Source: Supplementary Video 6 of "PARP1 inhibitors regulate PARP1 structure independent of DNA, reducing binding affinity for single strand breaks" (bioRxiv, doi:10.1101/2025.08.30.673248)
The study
The authors use atomic force microscopy (AFM), with bulk assays, to examine single purified human PARP1 and PARP2 molecules with and without PARP inhibitors, and how inhibitor exposure relates to DNA binding.

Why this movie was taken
It belongs to the high-speed AFM set comparing untreated and compound-treated PARP1 and PARP2. Here recombinant PARP2 exposed to talazoparib, without DNA, is adsorbed to mica and scanned in liquid at room temperature. There are no cells or fluorescent labels: colour is height, on a bar from -0.5 (black) to 2.5 (white), in nm, with 0 the mica surface. Bright spots are proteins. The text calls it a compilation, so several recordings probably play in sequence; the scale bar is 20 nm in the first frame and 30 nm in the last. The printed clock reads 0.00 s at first and 111.40 s at the end, and probably restarts with each clip. Scan speed was 300 lines/s, 256 x 256 pixels. Identification rests on caption, file order and text; no treatment is printed in the frames.

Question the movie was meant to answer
What shapes do individual talazoparib-treated PARP2 molecules have, and how much, if at all, do these shapes vary over time?

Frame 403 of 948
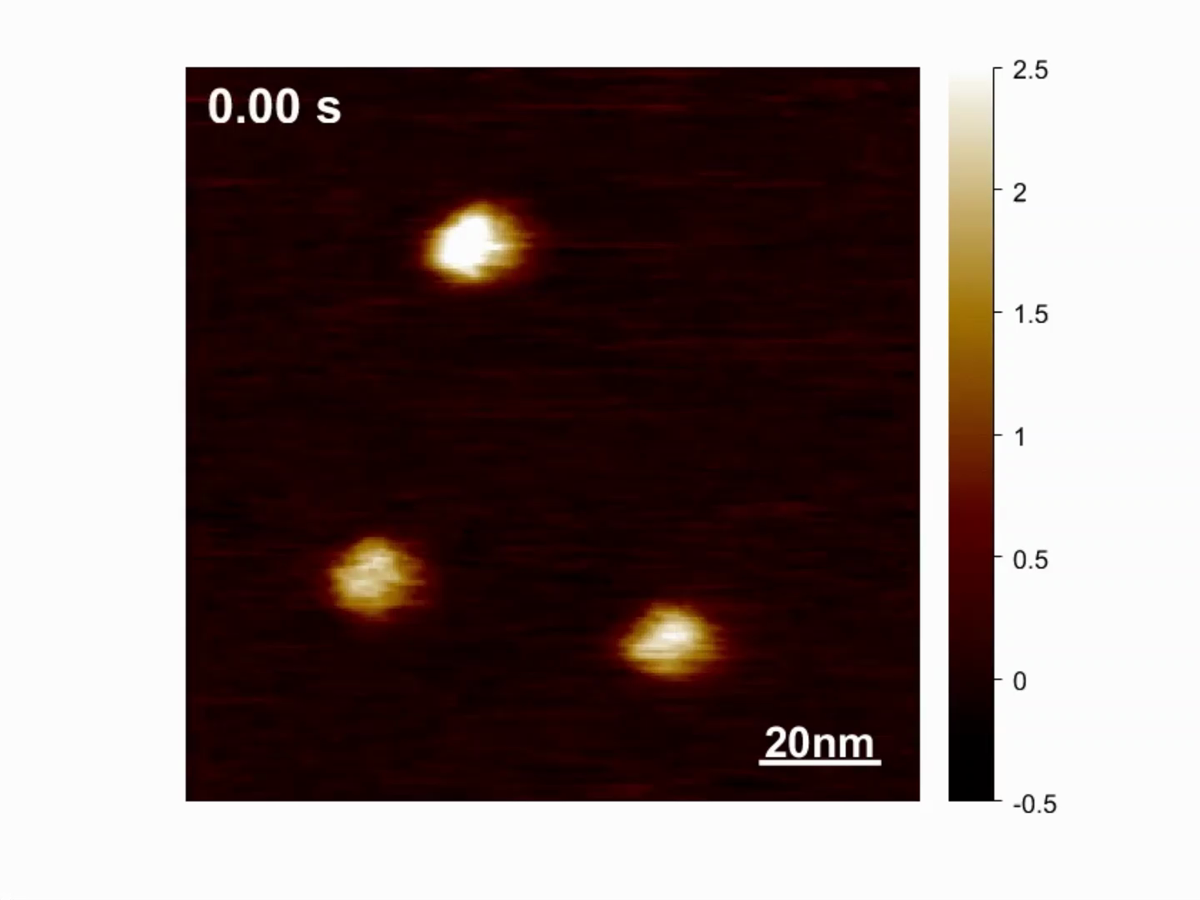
PARP2 is a DNA-break sensor. From other work, a flexible N-terminal tail leads into a WGR domain that grips broken DNA ends, followed by a catalytic region made of a helical domain and the ART fold. DNA binding normally loosens the helical domain, which otherwise blocks NAD+ access, so the ART can build poly(ADP-ribose); that automodification then helps release the enzyme. Talazoparib occupies the NAD+ pocket and stops this chemistry. With no DNA present, the experiment asks what shape the inhibitor-exposed protein adopts by itself, and whether its domains shift relative to one another.

At the start of this recording, three well-separated particles, presumably PARP2, sit on the mica as compact, rounded bodies, with no extended arm or clearly separated domains. Each spans roughly 15 nm, a width the tip inflates, so closely packed domains could merge into one outline. Two stand about 2–2.5 nm high, while the third exceeds 2.5 nm on one side and slopes to a lower shoulder. That difference could reflect another orientation on the mica, another conformation, or a dimer; height alone cannot decide. The disordered tail would probably escape detection. One time point shows variation between molecules, but not yet whether any single molecule changes shape.

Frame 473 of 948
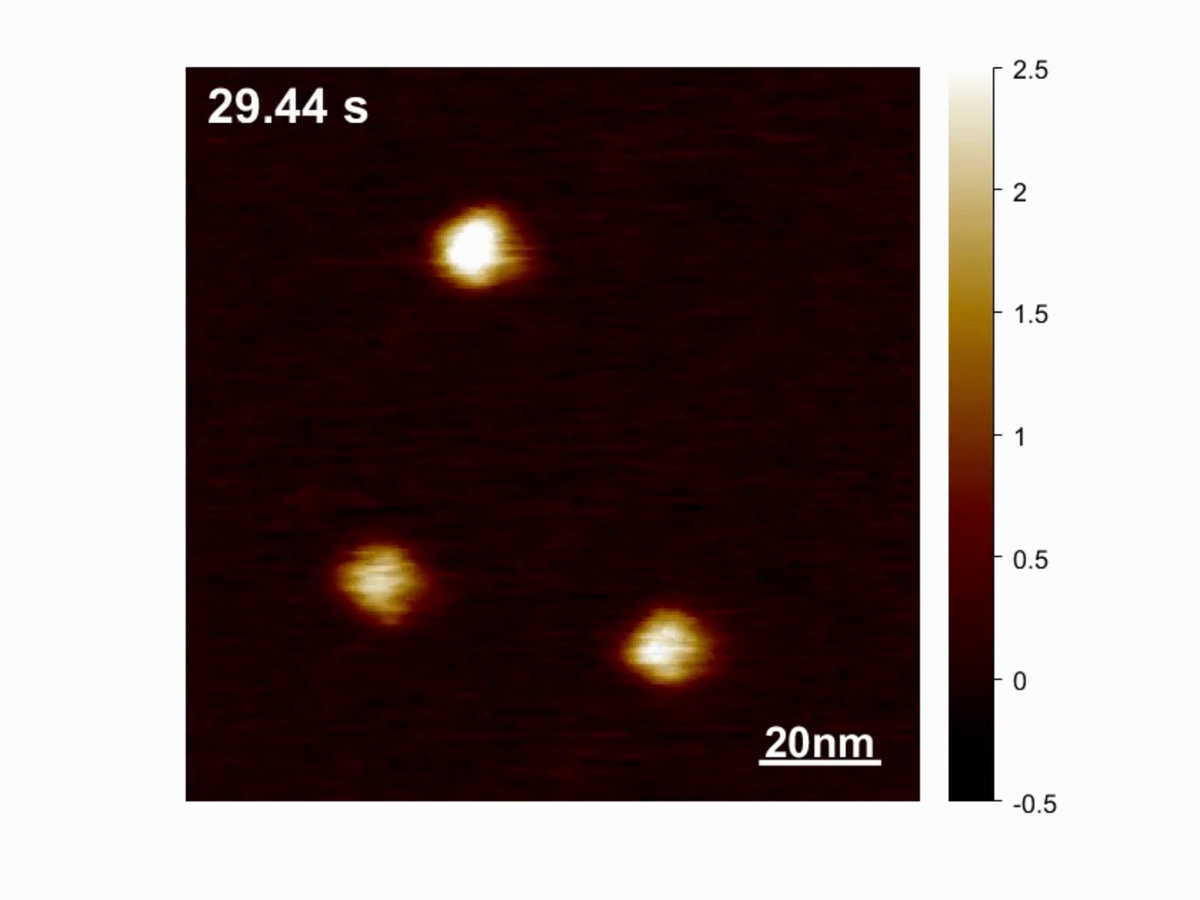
Each PARP2 molecule keeps a compact, single-bodied shape for the whole 29 s. None extends an arm, splits into separate lobes, detaches or meets a neighbour. Their edges shift by about a nanometre from scan to scan, while the two lower summits vary by no more than about half a nanometre; the tallest one saturates the scale, so its summit cannot be followed. The tall particle's shoulder and the slanted outline of the lower-right one both look rounder now, but these variations are no larger than the flicker between scans, so I would not call them domain rearrangements.

The height ranking also persists: the tallest particle stays tallest. This argues against the molecules swapping between tall and low forms over seconds, and favours a lasting difference such as orientation on the mica, a dimer or a long-lived conformation.

The WGR and catalytic regions probably lie too close together for the tip to separate. In solution, DNA-free PARP2 scatters X-rays like two domains on a flexible linker (PMC5052650), so mica contact could be restraining a motion that exists in free protein. Each molecule takes roughly 0.1 s to scan, so faster motions, or subtle loosening of the helical domain, would be missed. Without untreated PARP2 here, the stability cannot be credited to talazoparib.

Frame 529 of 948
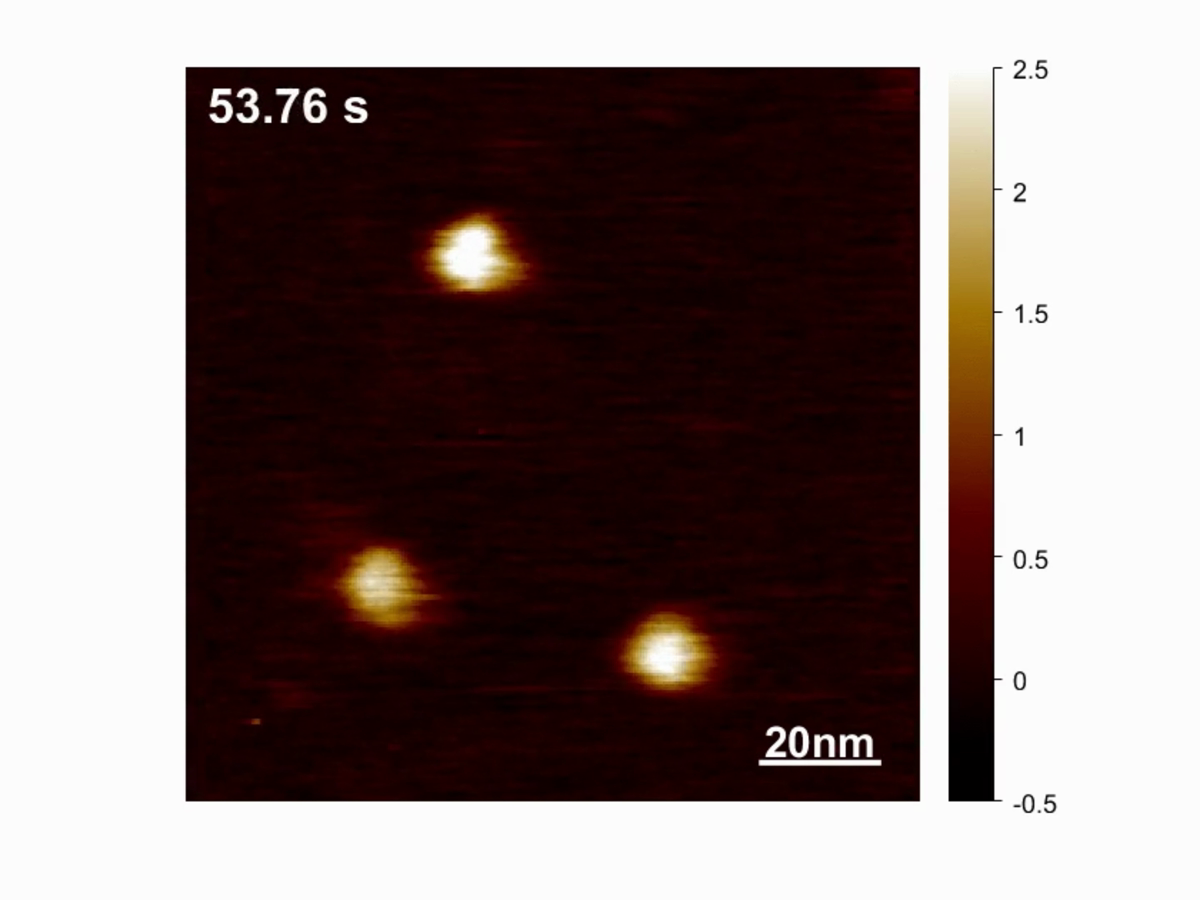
The three PARP2 molecules stay compact and adsorbed for another 24 s, with their spacing preserved to within about a nanometre. None opens, splits or leaves the surface, so contact with the mica is enough to prevent wandering and perhaps to damp domain motion too.

What varies is small and reversible. At about 46 s the lower-right summit falls to roughly 2.1 nm and the lower-left one to 1.8 nm, while the tallest molecule's saturated cap nearly vanishes; all recover within a few scans. Separate molecules sinking together point to a change in tip force or tracking, not to a conformational change in any one of them. The tallest one shows a low shoulder near 33 s and again now, with rounder outlines between. Such a shoulder could be a fixed part of the protein resolved only in some scans, or a small segment shifting slightly. Brief one-sided bulges run along the scan lines, so tip tracking is a likely alternative to a mobile tail.

The lower-left molecule remains the lowest, near 2 nm, which strengthens the case for lasting differences between molecules over interconversion within this minute. Their cause, and any contribution from talazoparib, remain unresolved.

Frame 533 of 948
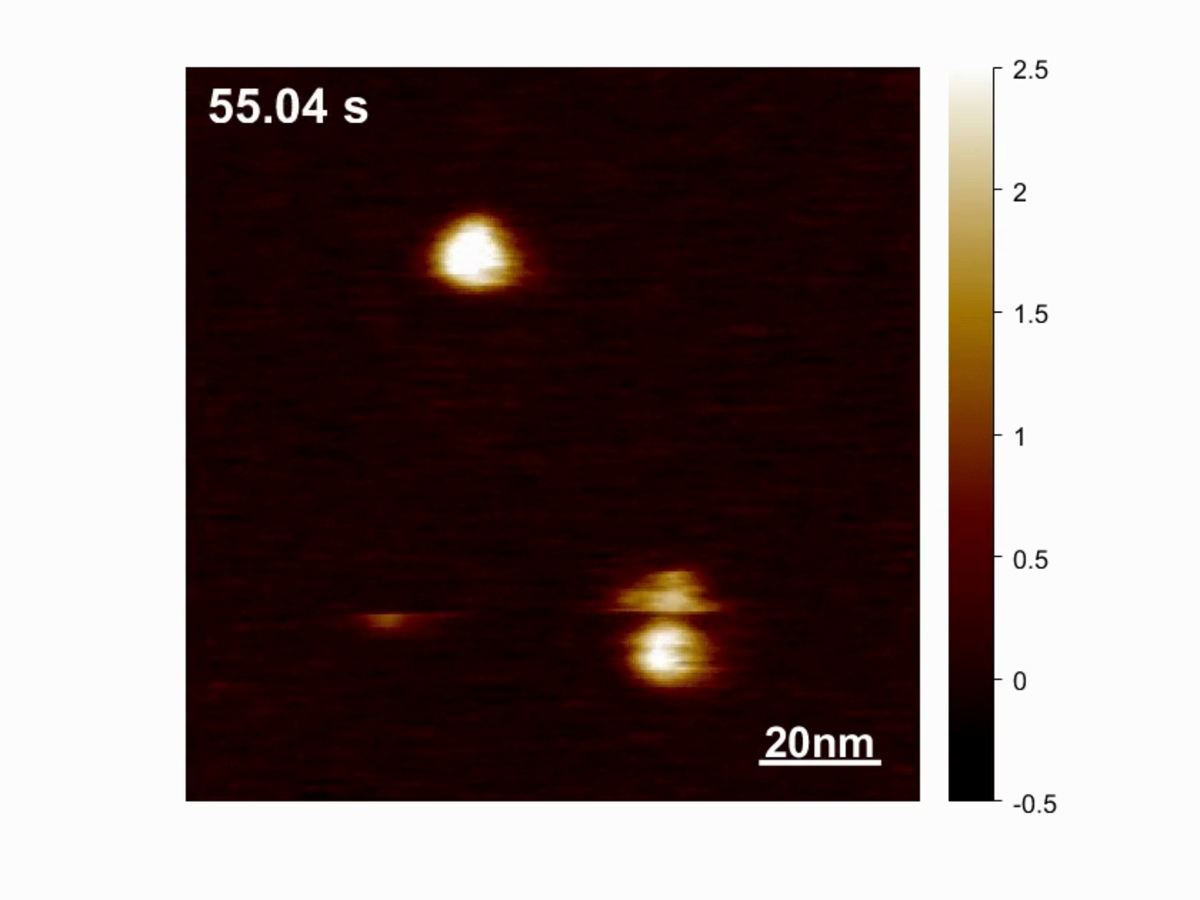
The lower-left PARP2 molecule has apparently lost its hold on the mica and been relocated about 45–50 nm, to beside the lower-right molecule. Only a sliver of its lower edge remains at the old site, and a new particle of similar height, about 2 nm, sits next to the neighbour. Both are cut off at the same scan line, so one molecule probably switched places within milliseconds, partway through the scan. The flat edge is therefore not a torn or opened protein.

The move runs almost exactly along the scan lines, so the tip probably dragged or carried it. Spontaneous release and rebinding is possible, while a new arrival coinciding with a departure is less likely. This molecule was evidently anchored more weakly than the other two, although it had kept its place for 54 s. Its closeness to the neighbour does not show dimerisation. The other two molecules stay compact, with no sign that this displacement reflects a domain opening.

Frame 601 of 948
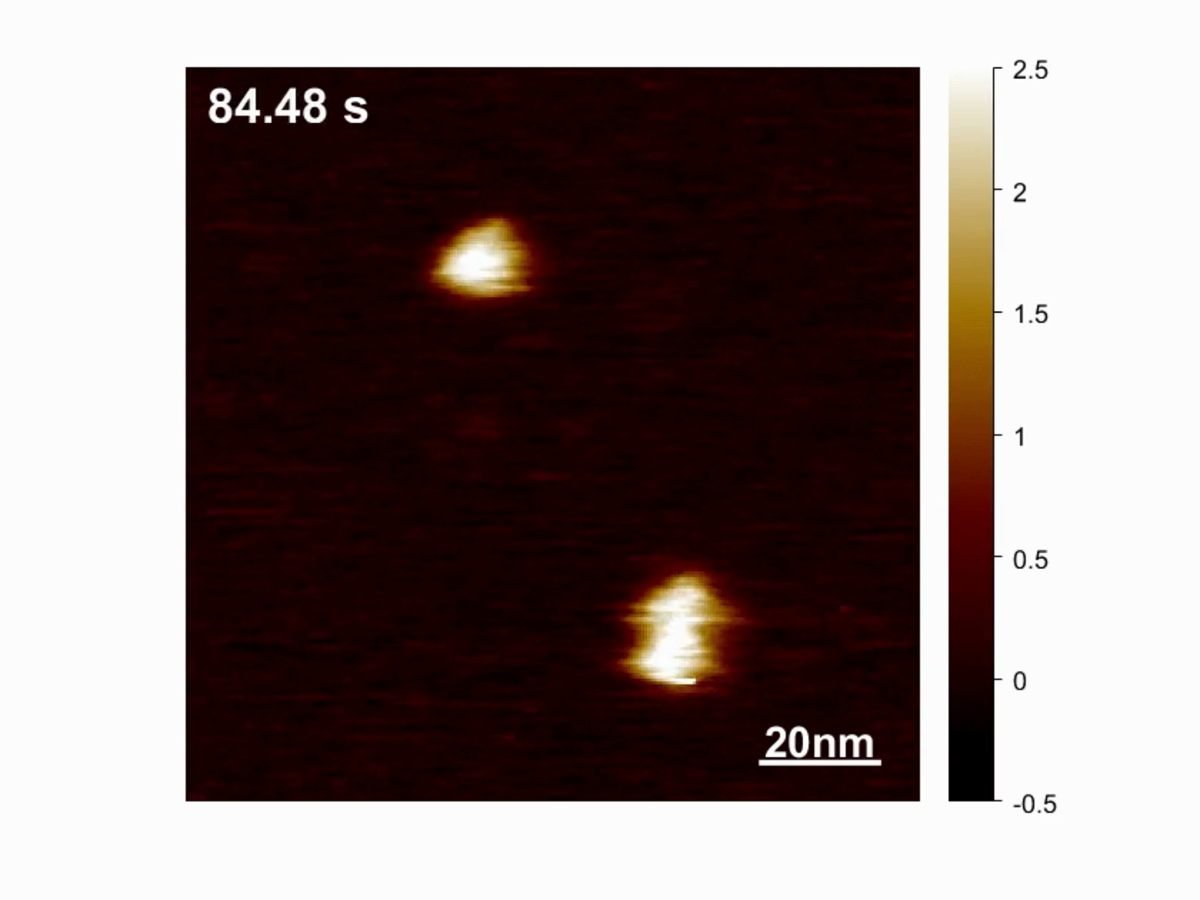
The relocated PARP2 molecule stays beside its new neighbour for the remaining 29 s, and their tip-broadened outlines merge into one body about 20 nm long with a shallow waist. Nothing reappears at the old site, supporting a single one-way transfer. The molecule has apparently regained a firm hold, either on mica or through contact with the other PARP2. A weak protein–protein contact is possible, but passive crowding would look the same. Because we saw this pair come together, its two lobes should not be read as one PARP2 opening into separate domains.

The relocated molecule rises from about 2 nm to the top of the scale, at least 2.5 nm, and the pair's footprint grows by about a fifth, while the isolated molecule grows neither taller nor larger. A change in tip force would act on both, so something local to the pair, such as reorientation after landing or closer overlap, explains the rise better. The height ranking among the three has therefore disappeared without any demonstrated conformational switch.

The isolated molecule remains compact and in place, although its outline shifts between round and angular. At about 68 s its summit dips to roughly 2.4 nm, but the pair sinks in the same scan, so tip force or tracking is the likely cause. At 79 s it shrinks alone for one scan and recovers.

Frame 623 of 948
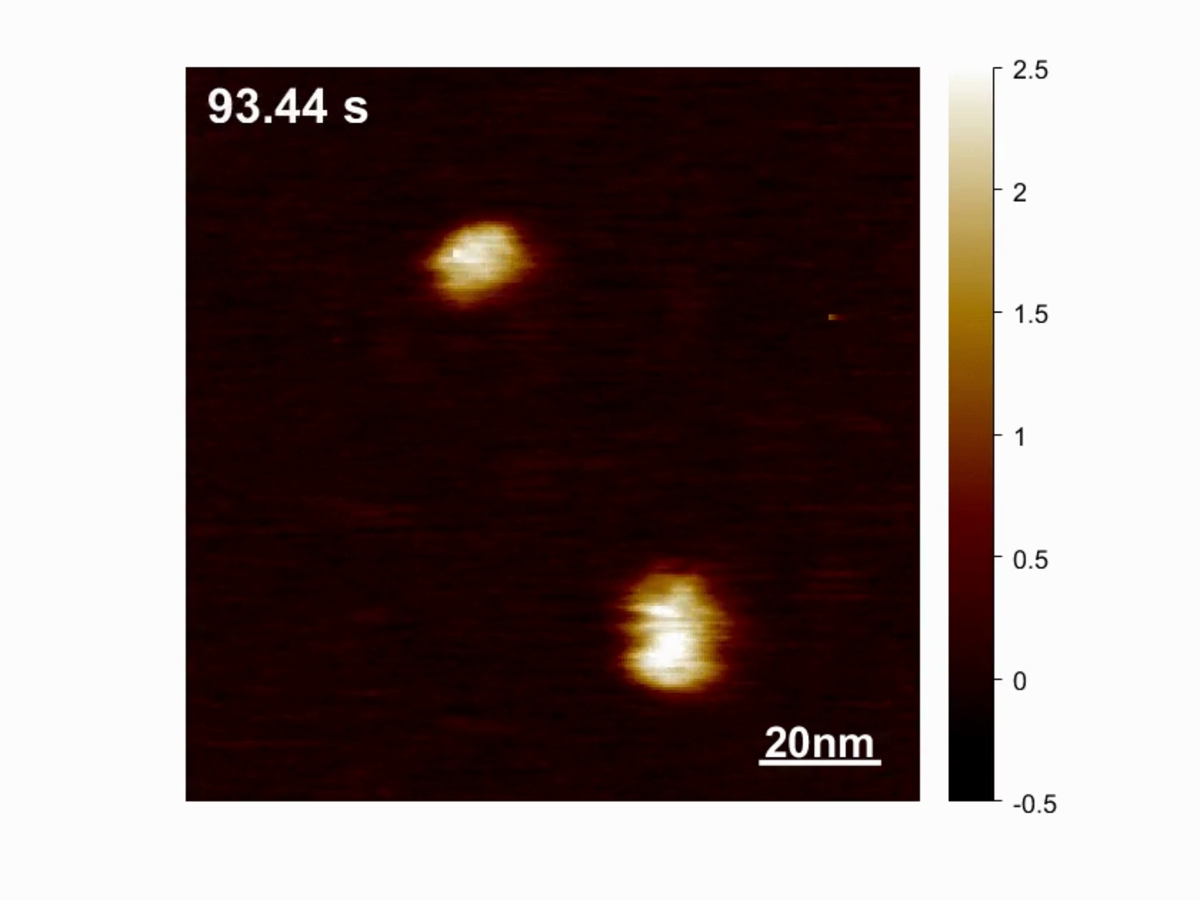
The two neighbouring PARP2 molecules stay together for another 9 s, neither separating nor merging further. The waist between them is clear at about 90 s and faint before and after, so it more likely reflects how well the tip resolves the cleft than repeated contact and release. At 93 s their shared outline keeps its size, but much of the saturated cap is lost and the upper molecule's far edge drops to roughly 2 nm. One scan cannot show whether it tilted or its domains shifted.

The isolated molecule remains compact, but its summit becomes unsteady. It dips to about 2.4 nm at 88 s while the pair stays high, recovers at about 90 s, then eases through about 2.45 nm to 2.3 nm at 93 s. It sheds no domain and does not spread out. The 88 s dip is its own, so slight compression or rocking on the mica is plausible. The 93 s drop is shared with the pair, so a change in tip force or sharpness could contribute to that one. Nothing here requires PARP2 to open, although nanometre-scale domain movements remain possible.

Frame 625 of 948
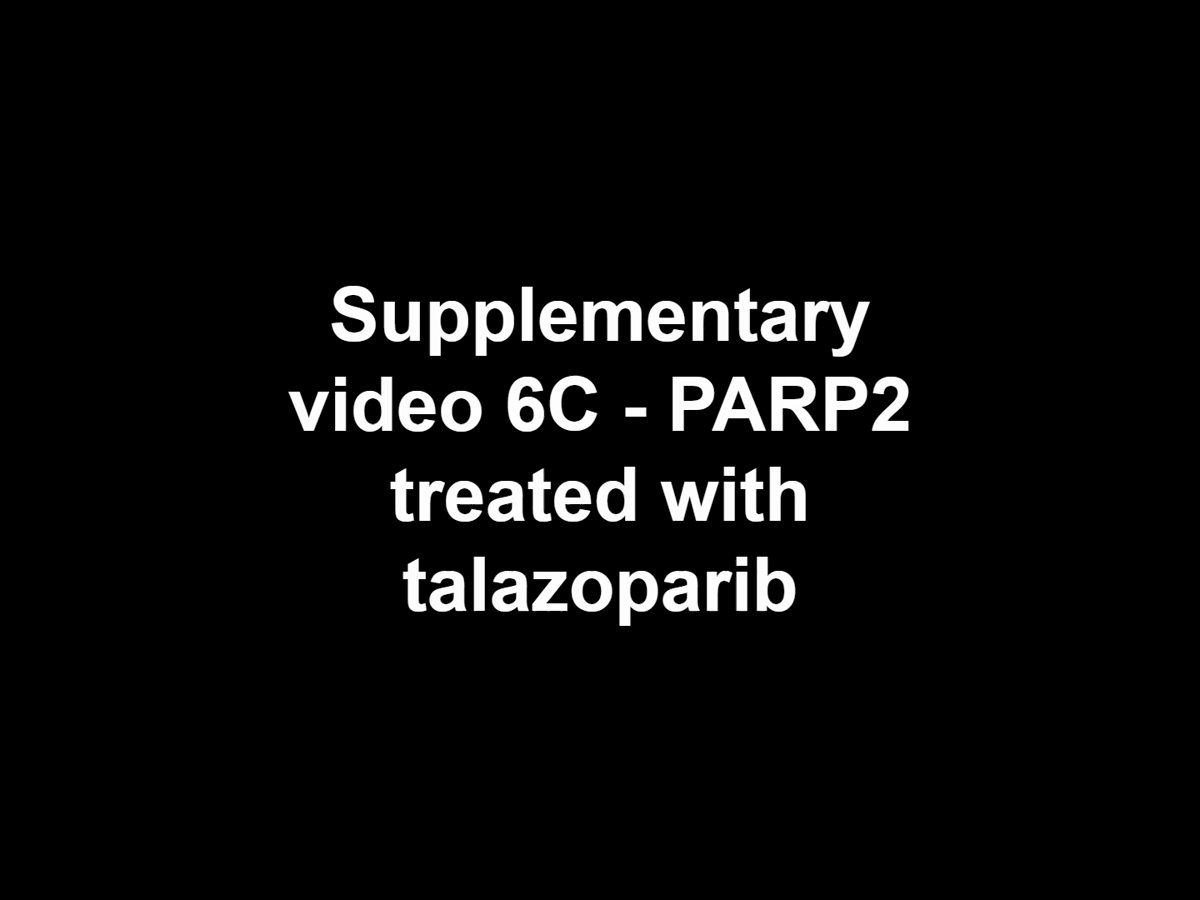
No PARP2 molecule acts in this interval: the recording ends near 93 s, and a title card introduces clip 6C, "PARP2 treated with talazoparib". The disappearance of the isolated molecule and the adjacent pair is therefore an edit, not desorption. The clip just finished followed a card of its own, 6B, naming the same protein and treatment, so both recordings are labelled alike.

The finished clip showed three molecules that stayed compact for about 93 s. Outlines shifted by about a nanometre and summits mostly by a few tenths of a nanometre, and some dips were shared by separate molecules and so probably came from the tip. The one large event was the relocation of a whole molecule, probably by the tip, rather than a domain opening. That fits WGR and catalytic regions lying close together, whether by their own contacts or because mica holds them, but three molecules, two of them later in contact, are a small sample.

The next clip probably shows different molecules, so it can test whether this compactness recurs. It cannot, without untreated PARP2, show that talazoparib causes it.

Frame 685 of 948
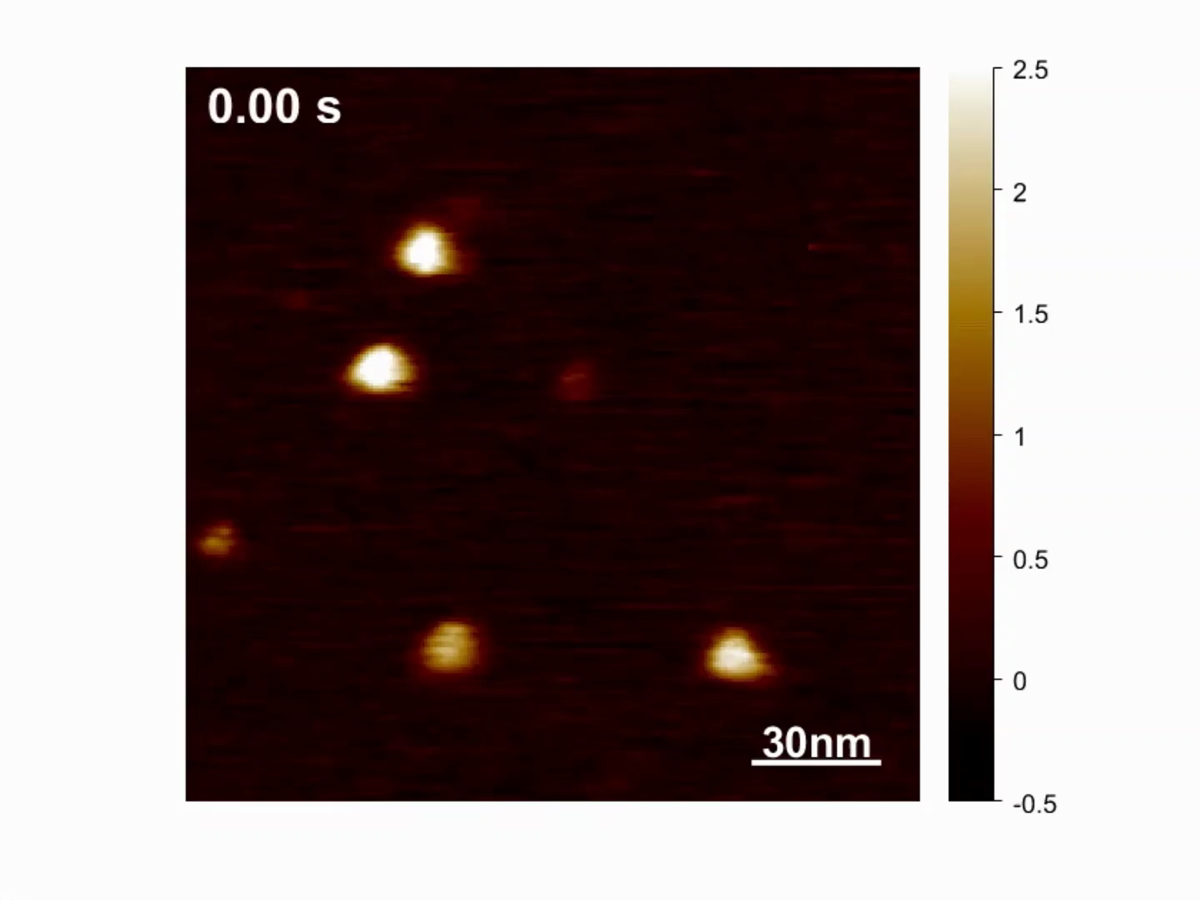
In this second recording, the talazoparib-treated PARP2 molecules again start as compact, single bodies. Four well-separated particles, each about 14–15 nm across with tip broadening, show no resolved arm or split into lobes. Compactness therefore recurs in what are probably different molecules, consistent with WGR and catalytic regions packed together.

Their heights differ: the upper two exceed 2.5 nm, where the scale saturates, the lower-right one reaches roughly 2.3–2.5 nm, and the lower-middle one stays near 2 nm. Within one scan, different orientations on mica are a simple explanation; different conformations or a dimer remain possible.

Two smaller features, about 1.3 nm high at the left edge and 0.5 nm in the middle, look too low to be intact folded PARP2 like the others. They may be fragments, flattened protein or contaminants. A faint patch beside the uppermost molecule could be a loose segment, but unrelated debris is equally plausible. Only later scans can test whether it belongs to the protein.

